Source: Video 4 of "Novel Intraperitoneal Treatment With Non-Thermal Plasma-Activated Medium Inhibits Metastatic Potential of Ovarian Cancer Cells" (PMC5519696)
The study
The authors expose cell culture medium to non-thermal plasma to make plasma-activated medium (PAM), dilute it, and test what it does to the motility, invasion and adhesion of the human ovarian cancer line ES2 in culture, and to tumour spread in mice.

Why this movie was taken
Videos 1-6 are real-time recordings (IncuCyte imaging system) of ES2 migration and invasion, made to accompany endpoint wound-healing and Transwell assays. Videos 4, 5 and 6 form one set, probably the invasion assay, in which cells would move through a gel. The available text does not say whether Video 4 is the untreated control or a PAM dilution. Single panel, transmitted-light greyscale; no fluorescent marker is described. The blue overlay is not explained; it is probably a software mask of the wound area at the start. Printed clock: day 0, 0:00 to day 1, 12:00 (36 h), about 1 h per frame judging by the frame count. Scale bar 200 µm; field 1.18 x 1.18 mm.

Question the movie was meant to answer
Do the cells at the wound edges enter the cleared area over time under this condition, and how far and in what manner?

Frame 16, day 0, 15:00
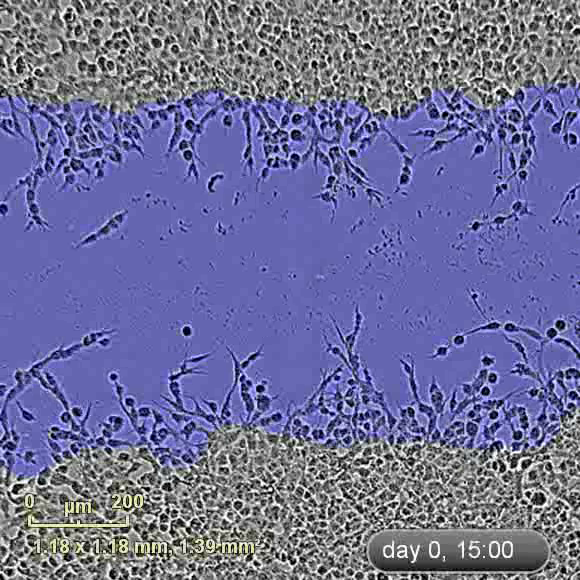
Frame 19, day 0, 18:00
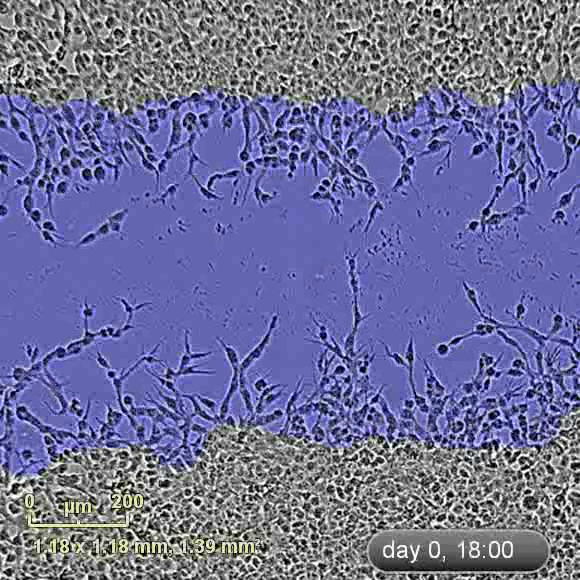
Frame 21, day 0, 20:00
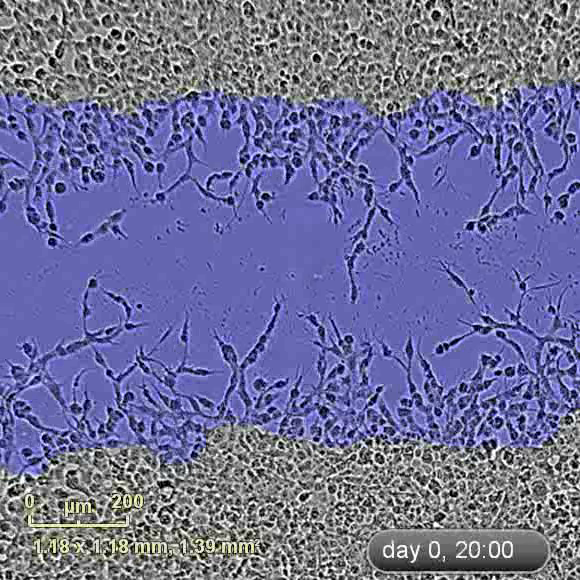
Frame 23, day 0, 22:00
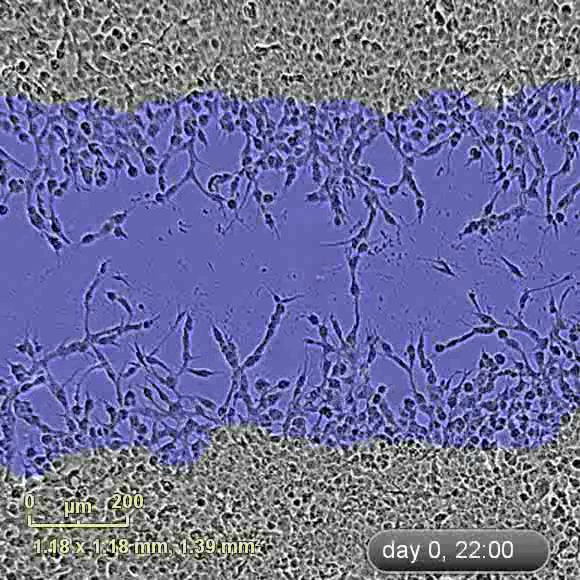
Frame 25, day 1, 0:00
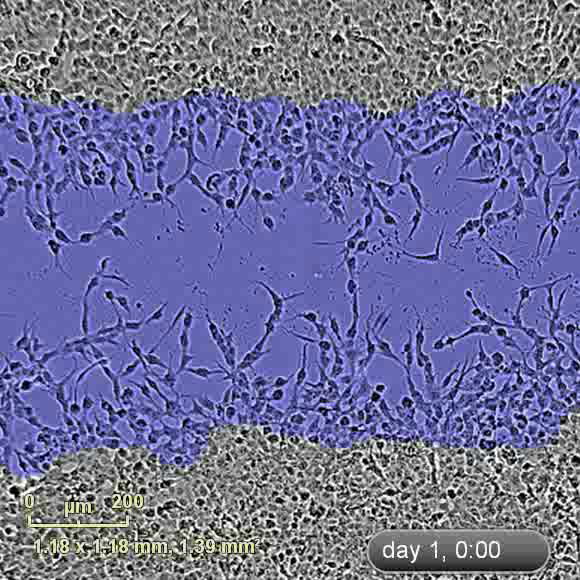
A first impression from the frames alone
First link between the two fronts breaks and then re-forms along nearly the same line, first as a thin process and then as a file of cells. Seen: a lower-front file and an upper spindle form a continuous line at 19 h. The lower base is open by 20 h, a thin process closes it by 21 h, and cell bodies occupy it by 24 h. The second link then lasts to 36 h. Inference: the first, failed link may leave a lasting track (opened or aligned matrix, deposited adhesion proteins, or a retraction fibre too fine to see) that makes the second link easier to build and more stable. Alternatives are one very thin connection that never broke, or chance re-contact by the nearest tips.

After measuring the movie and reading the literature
Broken cell bridge rebuilds along its old path
In one gel-covered wound, a chain of ovarian cancer cells joining the two sides lost its lower part for one hourly frame and was refilled along the same curved line to within about 2 micrometres, though most broken or vacated stretches in these movies were not refilled and the cause was not tested.

Most vacated stretches in these movies are not refilled, and the proposed cause cannot be tested here. What is solid is one event, with one close companion.

In Video 4, the untreated control of a Matrigel-overlay wound assay, a file of ES2 cells meets an upper spindle at 19 h. At 20 h its lower third is empty, the rest hangs from the upper side, and the base cell is round. At 21 h a thin process crosses the gap, at 22 h it is thick, and at 23 h an elongated body fills it. The link is still there at 36 h. The new link lies within about 0.5 px rms (1 µm) of the old one and repeats its bow rather than the straight chord. A second strand in the same movie, attached to one front, is lost in frame 20, thin in 21 and thick in 22.

Is it general? Vacated flat patches are re-entered more than displaced, never-visited ones: 34% versus 2% in Video 4 and 26% versus 0.2% in Video 5. This holds in Video 4 without the two strands (32% versus 1.5%, 15 patches). But only 6 of 18 patches in Video 4, 9 of 34 in Video 5 and 1 of 10 in Video 6 were more than half refilled. Of 11 two-sided breaks in Videos 4 and 5, 3 clearly refilled, 2 about half, and 6 not at all. After two empty frames the bias stays clear of zero only in Video 5. Videos 1 and 3, without overlay, show none, but they are shorter, faster assays.

What held the line is inference. The gap block in frame 21 carries no detail, so compression could have erased a faint thread. A tether that never broke, a retraction fibre and a cell-free track all fit; chance re-contact or old debris near the first kink are weaker but open. I favour a thin cell-borne remnant; respreading along retraction fibres is known. A cleaved tunnel is not required. That the first link stabilises the second is untested.

The paper reports wound density and endpoint images only. The nearest work opened is the breast cancer trail study, with footprints and fibroblast tracks. What remains new is the example itself. Frequent imaging with membrane and matrix labels would separate thread from track.

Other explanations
1. One thin connection never broke (part of the 40% above): for, compression can hide faint threads and a process is back in 1 h; against, nothing traceable in frame 21. Not excluded.
2. Chance or geometric re-contact of two nearby tips (about 20%): for, both ends stayed close to the old line, only 3 of 11 two-sided breaks clearly refill; against, the bow is reproduced and displaced patches are rarely entered.
3. Pre-existing fixed feature guiding both links (about 12%): for, debris near the kink at (355,315) from frame 1; against, the second site is nearly empty beforehand (AC 0-19, frames 1-12).
4. Video artefact: under 5% for loss of cell bodies, since the base cell and upper file also change; real for a faint thread.
5. Mitotic rounding and respreading of the base cell (a sub-case of the thread explanation): a round cell is seen, two daughters are not resolved.

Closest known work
Nearest: PMC9091308 (opened in passages): breast cancer cells leave hyaluronan/vesicle trails that followers use. Same: cancer cells follow paths of their own kind. Differs: labelled trails, live imaging on a substrate, no broken and rebuilt strand.
PMC8257581 (opened in passages): MDCK footprints on micropatterns draw cells back to visited ground. Differs: no gel, no strand.
PMC10431708 (opened in passages): fibroblast retraction-fibre tracks guide cancer cells. Differs: another cell type makes the track.
PMC7614879 (opened in passages): daughters respread along retraction fibres into the mother's footprint. Fits a round base cell; no invasion strand.
PMC2519089 (opened in passages): ES-2 passage through Matrigel falls only about 30% with an MMP inhibitor, so a cleaved tunnel is not required; does not address path reuse.
Left as new: only the example, a cross-gap ES2 strand rebuilt on its old curved line under Matrigel.

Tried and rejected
Loose occupancy test: 2- to 17-fold ratios, inflated by flicker and jitter; replaced by the strict flat-patch test. With only the next frame as outcome the effect is small: 0.101 vs 0.001 in Video 4, and 0.039 vs 0.000 in Video 5 with an interval touching zero. The first two-sided break detector found none, not even the known site, so its null does not count; the corrected one finds the known site but classes the second strand as one-sided. Residual thread in frame 21: on path 98.2 versus background 102.3, SD 1.8, but frame 14 gives the same 98.2 and debris is present, so inconclusive. The gel-versus-plastic contrast is not a clean control: Videos 1 and 3 are 12 h long and close faster. Searches 30, 31 and 37 were off target; a check gave nothing closer.

